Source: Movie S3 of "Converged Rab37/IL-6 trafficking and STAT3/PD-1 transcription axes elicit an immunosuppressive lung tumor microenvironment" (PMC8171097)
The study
The authors study Rab37, a small GTPase of the family that regulates vesicle transport, in immune cells of lung tumours. They use Rab37 knockout mice, cultured macrophages and patient samples, and examine the cytokine IL-6 in relation to Rab37.

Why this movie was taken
It is one of a set of four live confocal movies of RAW264.7 mouse macrophage cells, each expressing a different GFP construct (empty vector, wild-type Rab37, active mutant or inactive mutant) together with RFP-tagged IL-6. By its caption number, this one is the Q89L mutant, a constitutively active, GTP-form Rab37. Green is GFP-Rab37 Q89L, red is RFP-IL-6, and yellow is where green and red overlap in the image. Single panel, no other stain. Images were taken about every 1 s for about 1 min (488 and 561 nm lasers); the printed clock runs from 0 to 1 min 3.6 s. Scale bar 10 µm.

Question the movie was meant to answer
Where are the Rab37 Q89L and IL-6 signals in the living cell relative to each other, and how, if at all, do they move over time?

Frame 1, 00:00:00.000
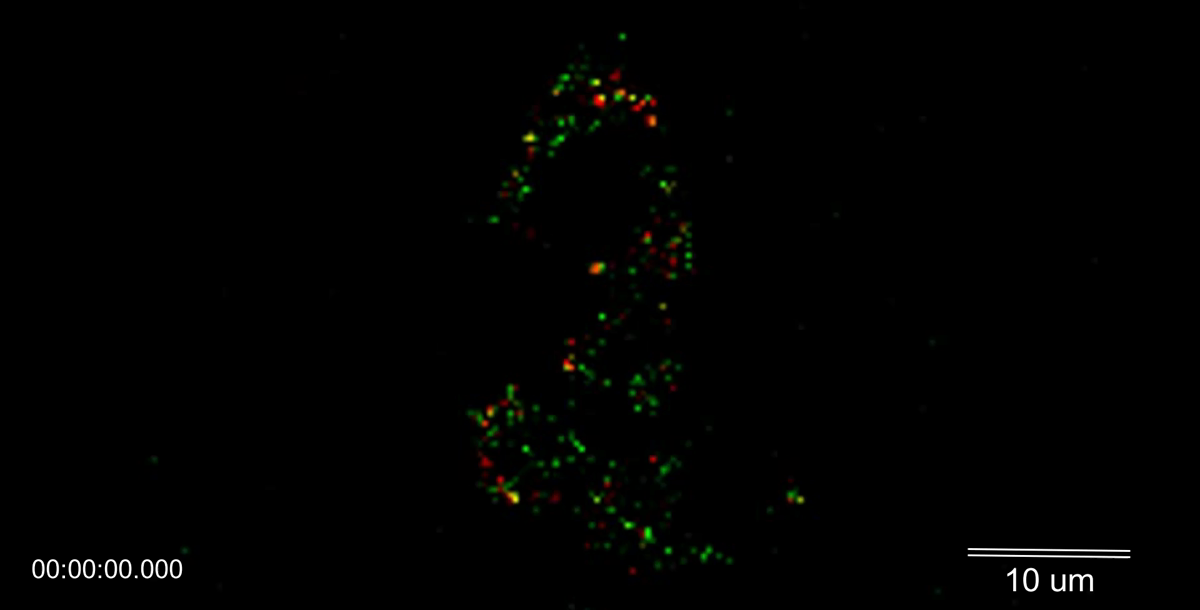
This macrophage is making a cytokine for export, and the experiment asks whether an active Rab37 travels on the carriers that hold it. IL-6 normally enters the ER, passes through the Golgi and leaves in carriers, in macrophages partly by way of recycling endosomes (PMC4209870), before fusing with the plasma membrane. Rabs work as switches: in the GTP form they sit on vesicle membranes and recruit motors, tethers and fusion machinery, and GTP hydrolysis lets them be recovered. Q89L should hold Rab37 in the GTP form, so it is expected to stay on membranes.

At the start, both proteins are in scattered puncta. That would suit membrane-bound Rab37 and packaged IL-6, but GFP alone also looks dotted in the empty-vector movie of this set, so the dots do not by themselves prove that Rab37 is on vesicles. The puncta skirt an empty area about 8 µm across, probably the nucleus, and spread through a body over 30 µm long; without a membrane marker, I cannot tell whether this is one cell or two. The populations overlap only partly. Several bright IL-6 puncta coincide with or touch Rab37, notably beyond the nucleus near one end and in one spot beside it, while many Rab37 puncta carry no detectable IL-6. Overlap at this resolution could mean one vesicle or two neighbours; shared movement would be stronger evidence.

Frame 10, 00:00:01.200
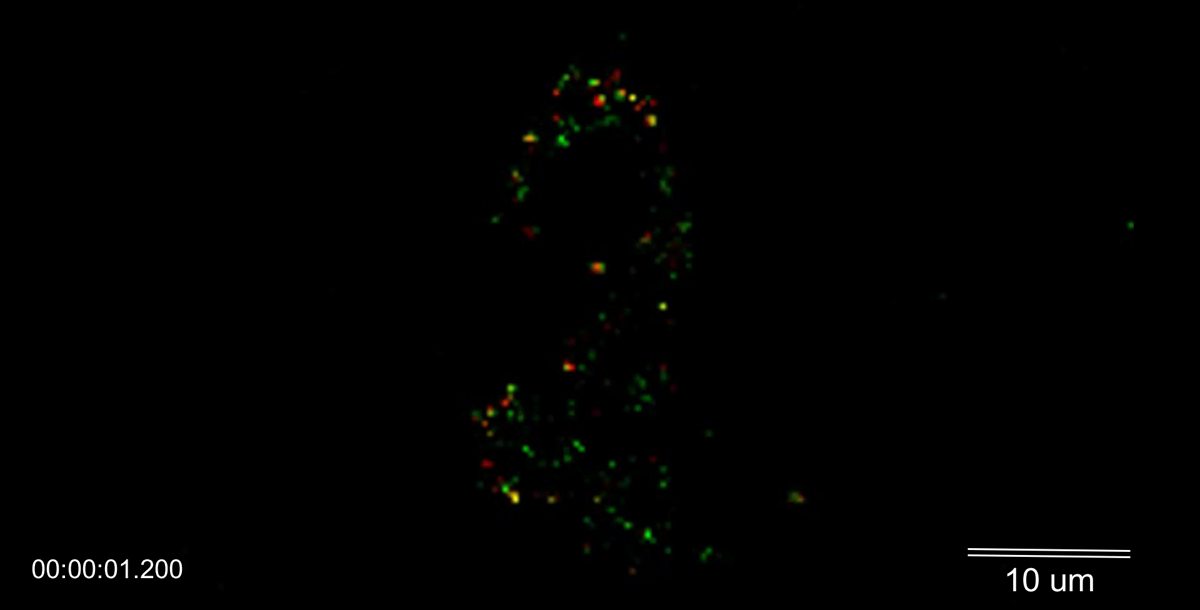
The carriers bearing the most IL-6 and Rab37 stay almost still over this second. The mixed punctum beside the nucleus, the one in the narrow part of the body, the brightest at the edge of the far lobe and several beyond the nucleus all reappear within a fraction of a micrometre. Motor-driven vesicles in other cells often travel around 1 µm per second, so these were probably paused, tethered or part of larger, slower compartments such as recycling endosomes. Both signals persisting together supports a lasting association, but two docked neighbours would look the same, and this image seems to blend in the previous scan, so it is not a fully independent sighting.

Many fainter puncta dim or disappear in one step, and the total IL-6 and Rab37 signals each fall by about a third. GFP-only cells filmed the same way show a similar first-step drop, so it probably comes from the change from a single scan to blended scans, with bleaching or focus adding to it, rather than from Rab37 or secretion. Overlap strengthens at a few sites, including an IL-6 punctum beyond the nucleus, but one image cannot separate Rab37 recruitment from a vesicle drifting alongside.

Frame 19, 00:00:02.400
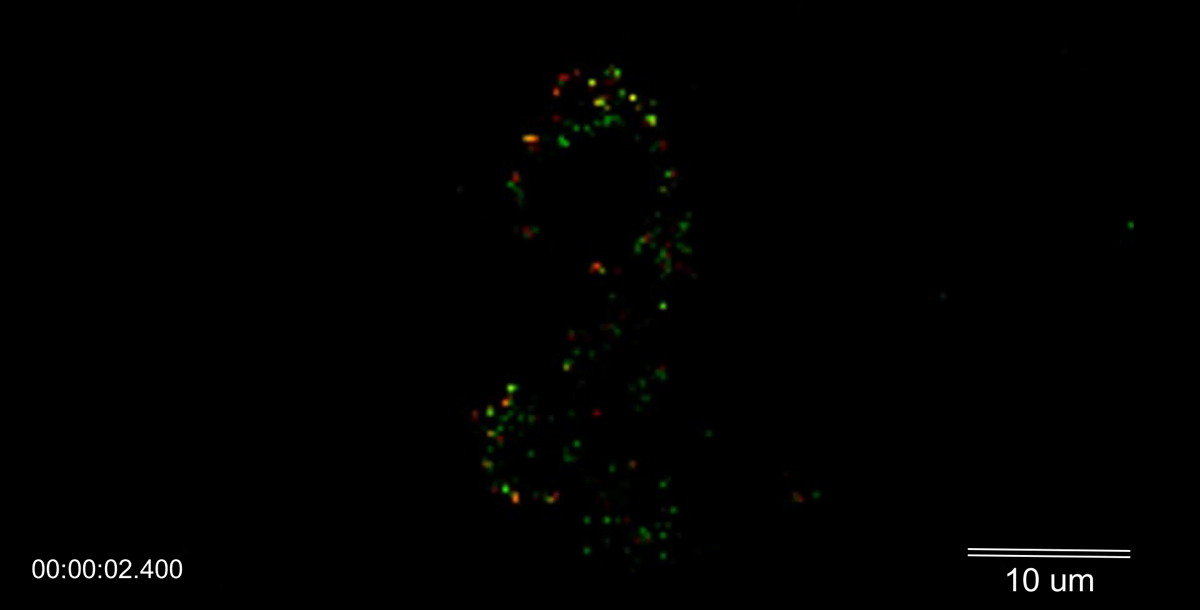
The larger carriers hold position again, but their protein mix does not stay fixed, which qualifies my earlier reading of a lasting association. Beyond the nucleus, an IL-6-rich punctum now shows strong Rab37 overlap, while the brightest punctum at the far lobe's edge shifts toward IL-6. Beside the nucleus, Rab37 now lies to one side of IL-6, as expected for two neighbouring vesicles or separate domains of one endosome. Such opposite changes argue against bleaching alone; small vesicles passing the sites, movement in depth or detection noise could all contribute.

In the narrow part of the body, the punctum loses most of its IL-6 signal and keeps a weak mixed one. Fusion could do this, but so could departure from focus, and no release is visible. Fine Rab37 puncta thin out in the far lobe yet become more conspicuous along one side of the nucleus, probably reflecting vesicle turnover through the optical section; no directed run can be traced at this interval.

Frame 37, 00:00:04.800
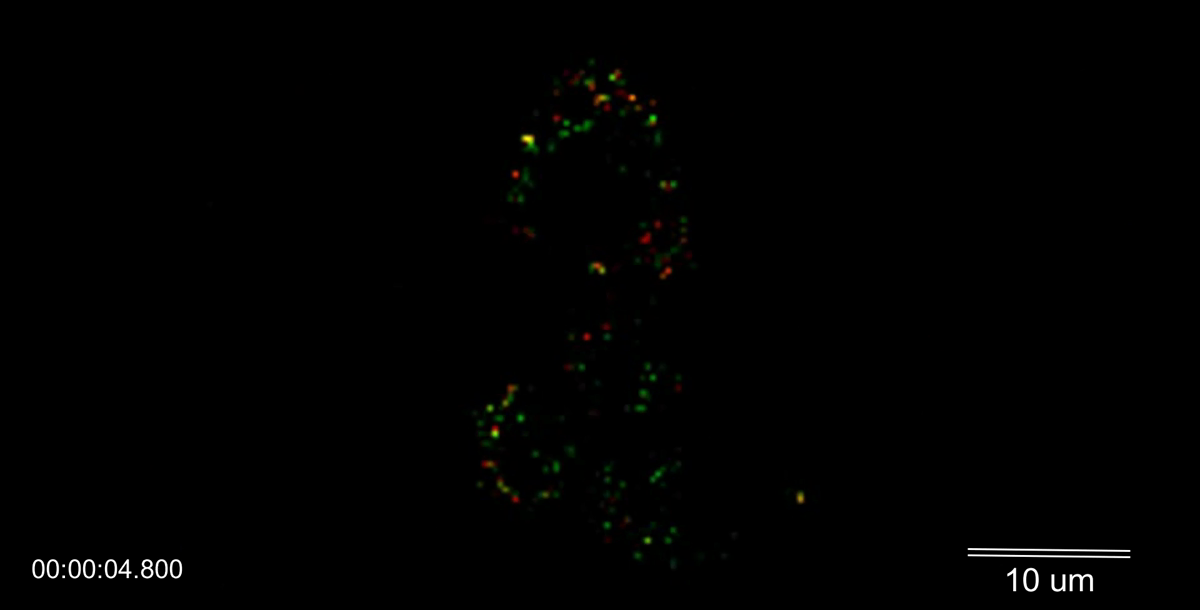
The compartments on the nuclear flanks stay nearly in place while the balance of Rab37 and IL-6 signal in them varies. The clearest case is the large IL-6-rich punctum on one side of the nucleus: Rab37 first overlaps only one end, leaving IL-6 alone at the other, then overlaps most of it with a Rab37 tail attached. The mixed site at the nuclear edge facing the narrow body also persists, now with Rab37 on both sides of IL-6. Both suit an endosome with shifting membrane domains or a cluster of docked vesicles. These structures span only a few samples of about 0.3 µm, however, so detection noise can redraw their outline as readily as vesicle rotation or small carriers arriving alongside.

On the other flank, IL-6 puncta brighten while Rab37 thins, so cargo and active Rab37 do not always rise together. The rise appears in two images, but these share a scan, so it counts as one change and not a trend. In the far lobe, a strongly Rab37-positive edge punctum weakens and becomes more IL-6-weighted. These mixed changes do not suit uniform bleaching, and no carrier shows a traceable joint run or release.

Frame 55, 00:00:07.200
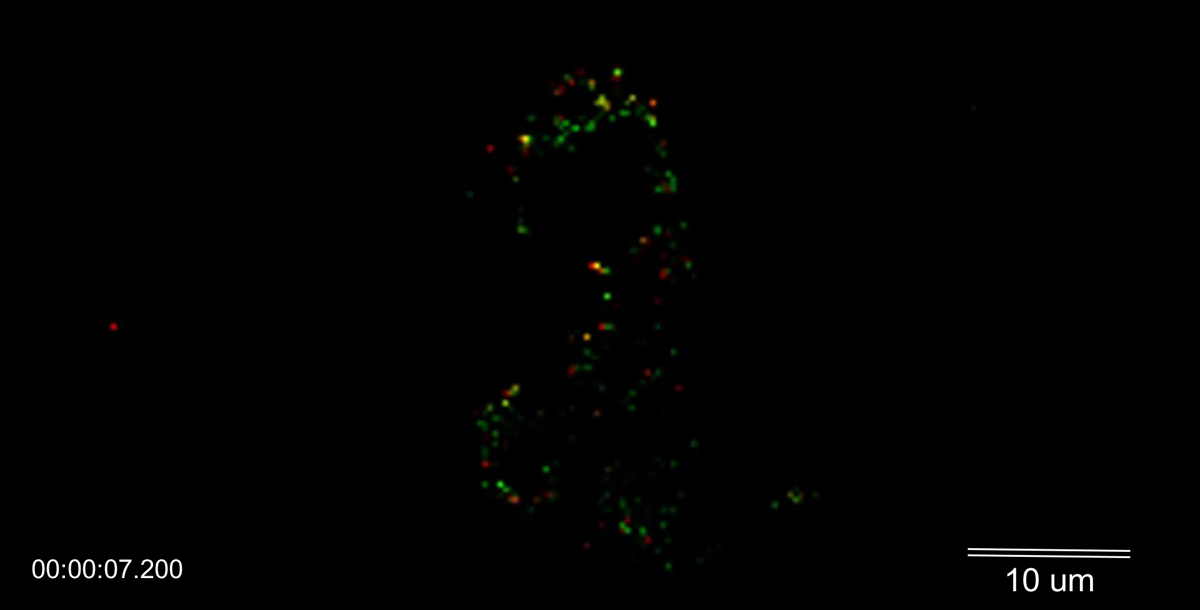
Active Rab37 appears on, or right beside, one IL-6 carrier that is already in place. In the narrow part of the body, a stationary IL-6-only punctum becomes mixed within about a second, with IL-6 retained; the next image shows the same overlap but shares a scan with this one, so I count a single gain. This fits Rab37 recruitment or fusion with a Rab37 vesicle, though a vesicle docking within the resolution limit, or counting noise in so faint a signal, would look the same. Beside the nucleus, the mixed compartment stays put: IL-6 strengthens first, then a shared core lies between IL-6 on one side and Rab37 on the other, again suggesting membrane domains or clustered vesicles.

Rab37 puncta, mostly without IL-6, fill in a fuller arc along one nuclear edge, so this mutant also marks sites without detectable cargo. On the flank where I reported IL-6 rising, the signal now falls, so that rise was transient. No carrier moves toward the surface, and the IL-6 spot appearing about 25 µm outside the cell has no track linking it to secretion.

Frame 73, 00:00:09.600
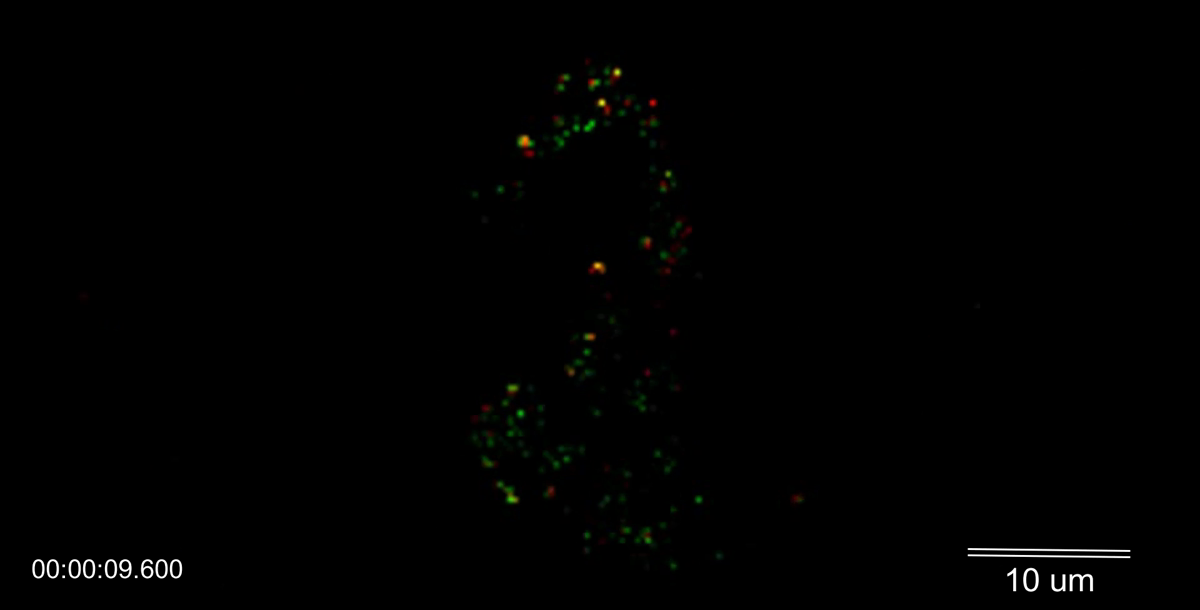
The larger compartments keep their places while their Rab37 and IL-6 signals vary from scan to scan. The narrow-body punctum, where I suggested Rab37 was building up, loses most detectable Rab37 and then becomes mixed again about a second later. That reversal weakens my recruitment-or-fusion reading and fits better with a small Rab37 vesicle passing, movement in depth or detection noise. Beside the nucleus, the separate Rab37 tail shows in two images that share a scan and is then gone, leaving a compact mixed core flanked by IL-6; it may have been a vesicle caught in a single scan rather than a tail that merged.

Beyond the nucleus, one Rab37-rich punctum gains IL-6 overlap, while a nearby mixed one becomes almost entirely IL-6, so there is no common trend. The Rab37 arc along the nuclear edge thins again as fine Rab37 puncta spread into one side of the far lobe, probably small vesicles crossing the optical section. The IL-6 spot outside the cell is gone by the next image, giving no evidence of secretion.

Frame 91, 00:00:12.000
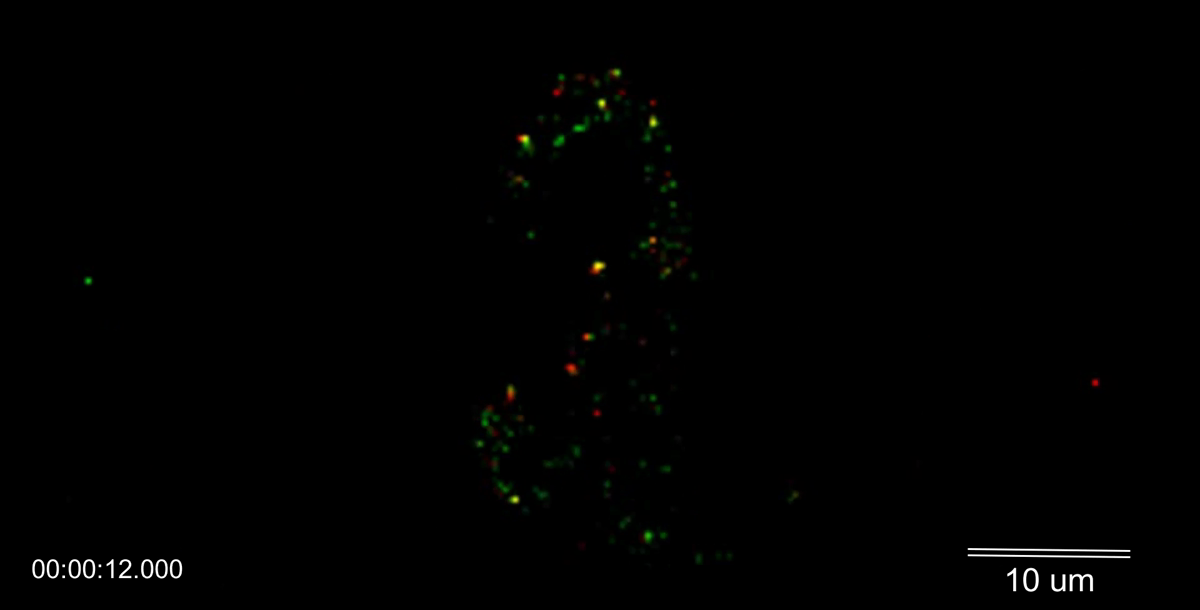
Shared Rab37–IL-6 signal does not mean one fixed carrier here. In the narrow body, the mixed punctum resolves into IL-6 with Rab37 immediately beside it, then Rab37 dims. That favours two neighbouring vesicles or endosomal domains over the uniform recruitment I first suggested. A second punctum just below stays mixed for one image, then becomes IL-6-dominated.

The opposite happens beyond the nucleus. A weak site on one flank gains IL-6 and Rab37 overlap, then becomes strongly Rab37-weighted, while an IL-6 punctum about 1 µm away fades. Cargo may have passed between them, but both are visible midway and no connecting track appears, so docking or movement in depth is equally possible.

The compartment beside the nucleus stays anchored, its overlapping core beside an IL-6-rich edge, still the best case for lasting association. Isolated Rab37 and IL-6 spots about 25 µm outside the cell have no path from it; they caution against reading single-image colour changes as trafficking or secretion.

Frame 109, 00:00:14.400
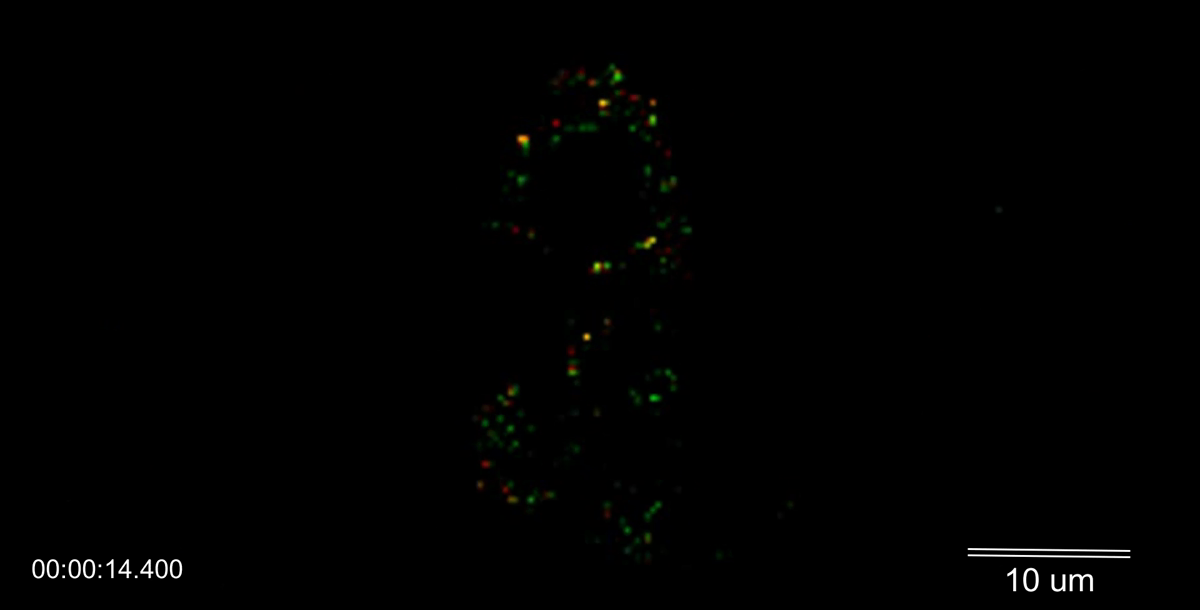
Rab37 comes to overlap a stationary IL-6 carrier at the nuclear flank opposite the tailed compartment. Rab37 first strengthens about 0.6 µm away while IL-6 stays put, then the two signals overlap with Rab37 trailing to the side. That order would suit a Rab37 vesicle docking on the carrier, or a Rab37-bearing tubule extending to it, but it rests on only two or three scans and a shift of two image samples, so a chance sequence of separate vesicles is equally possible. Fusion is not resolved.

In the narrow body, the upper IL-6 punctum returns to full overlap, while its neighbour just below regains Rab37 at its edge rather than throughout. These gains could be small Rab37 membranes visiting anchored IL-6 compartments, or mostly detection noise, because the Rab37 share at the lower site shows no memory from one independent scan to the next. The long-lived compartment beside the nucleus shrinks, and separate Rab37 reappears next to it, possibly a budding or neighbouring vesicle.

Cargo-free Rab37 puncta also form a curved string, perhaps around an endosome, but only in one image. No joint run or release is visible.

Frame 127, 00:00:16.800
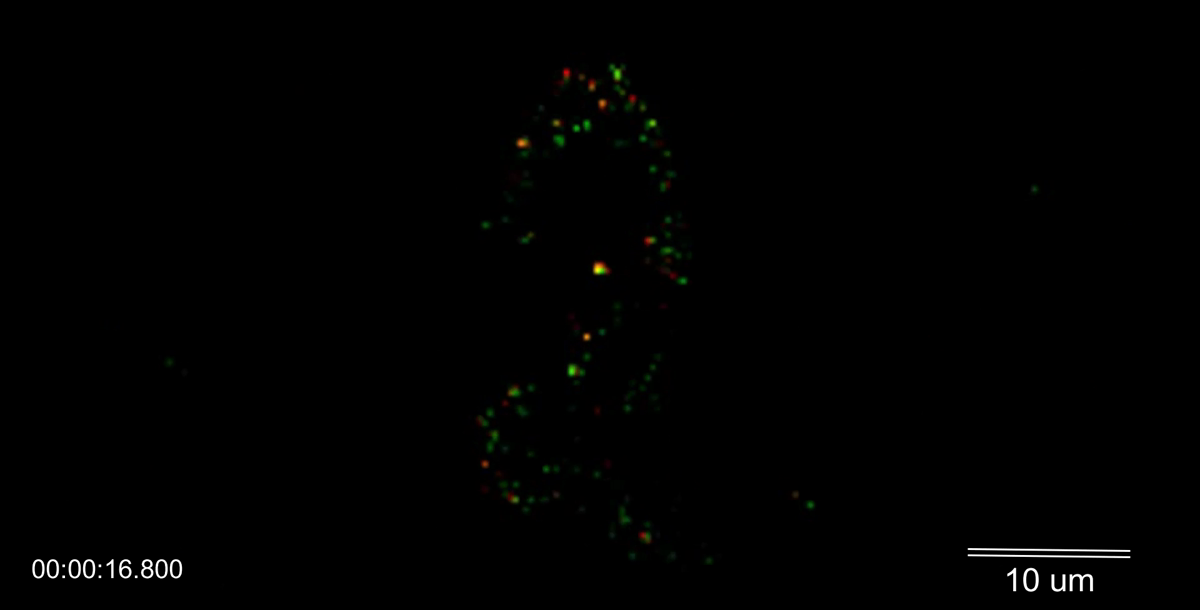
Rab37 overlap with IL-6 is brief at one nuclear flank and lasts longer at the edge facing the narrow body. Where I described Rab37 closing in on IL-6, the overlap appears in one more image that shares a scan with the last, then most Rab37 signal is lost and IL-6 dims by about a third in place, with weak Rab37 now on its other side. A brief visit or tether would fit better than fusion, although loss from focus would dim both signals in this way.

The long-lived compartment beside the nucleus goes the other way. Its separate Rab37 neighbour first touches it, then can no longer be distinguished as IL-6 and Rab37 both strengthen in the shared core. This weakens my budding suggestion and suits docking or regrouped endosomal domains.

In the narrow body, the lower site becomes strongly Rab37-weighted, leaving IL-6 at its edge, while the upper one shifts toward IL-6. The curved Rab37 string breaks up, so it was probably a chance array. No carrier shows a joint run or release.

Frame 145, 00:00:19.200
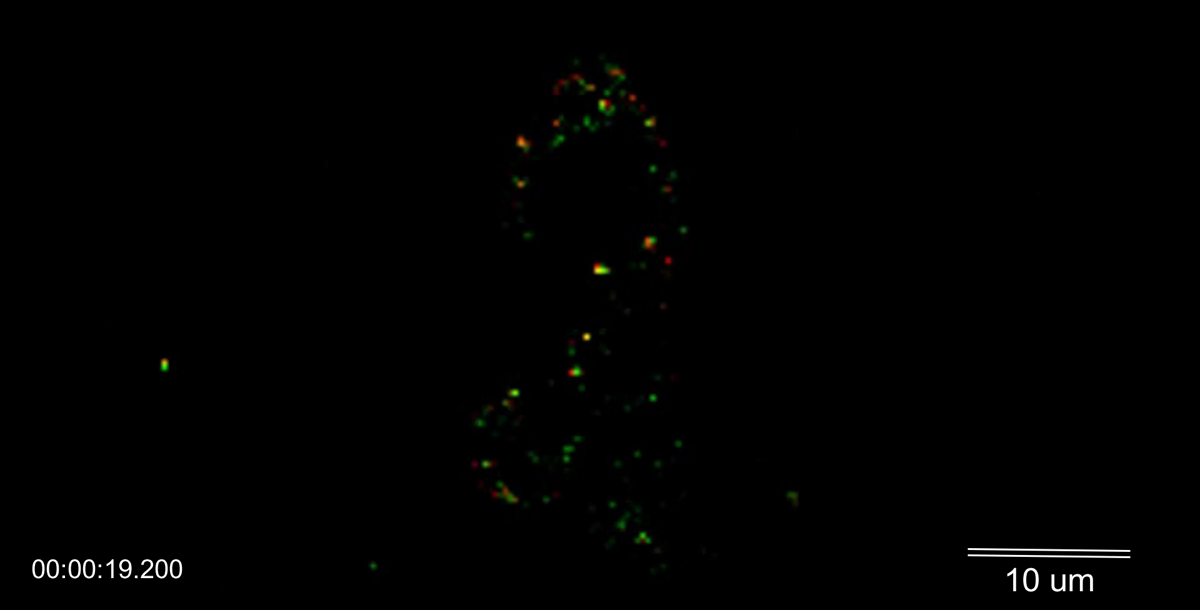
Rab37 signal rises at several anchored IL-6 carriers without moving them. In the narrow body, the upper punctum goes from IL-6-weighted to balanced overlap and stays there, and one beyond the nucleus also gains a Rab37-rich core. Rab37 recruitment or docking of a small Rab37 vesicle could both do this, but similar gains have reversed before, and two neighbouring images share a scan, so neither gain is a proven stepwise build-up.

Other sites show side-by-side arrangements. The lower narrow-body punctum changes from Rab37-weighted to IL-6 with Rab37 beside it, and the compartment next to the nucleus regains a Rab37 tail, so the earlier apparent merger was not lasting. At the opposite flank, IL-6 stays while Rab37 fades, then returns, which could be repeated visits, movement in depth or counting noise.

A spot about 19 µm outside the cell first brightens in Rab37, then becomes mixed. With no path from the cell, it could be a shed fragment or debris, so its change is not evidence of secretion. No joint run appears.

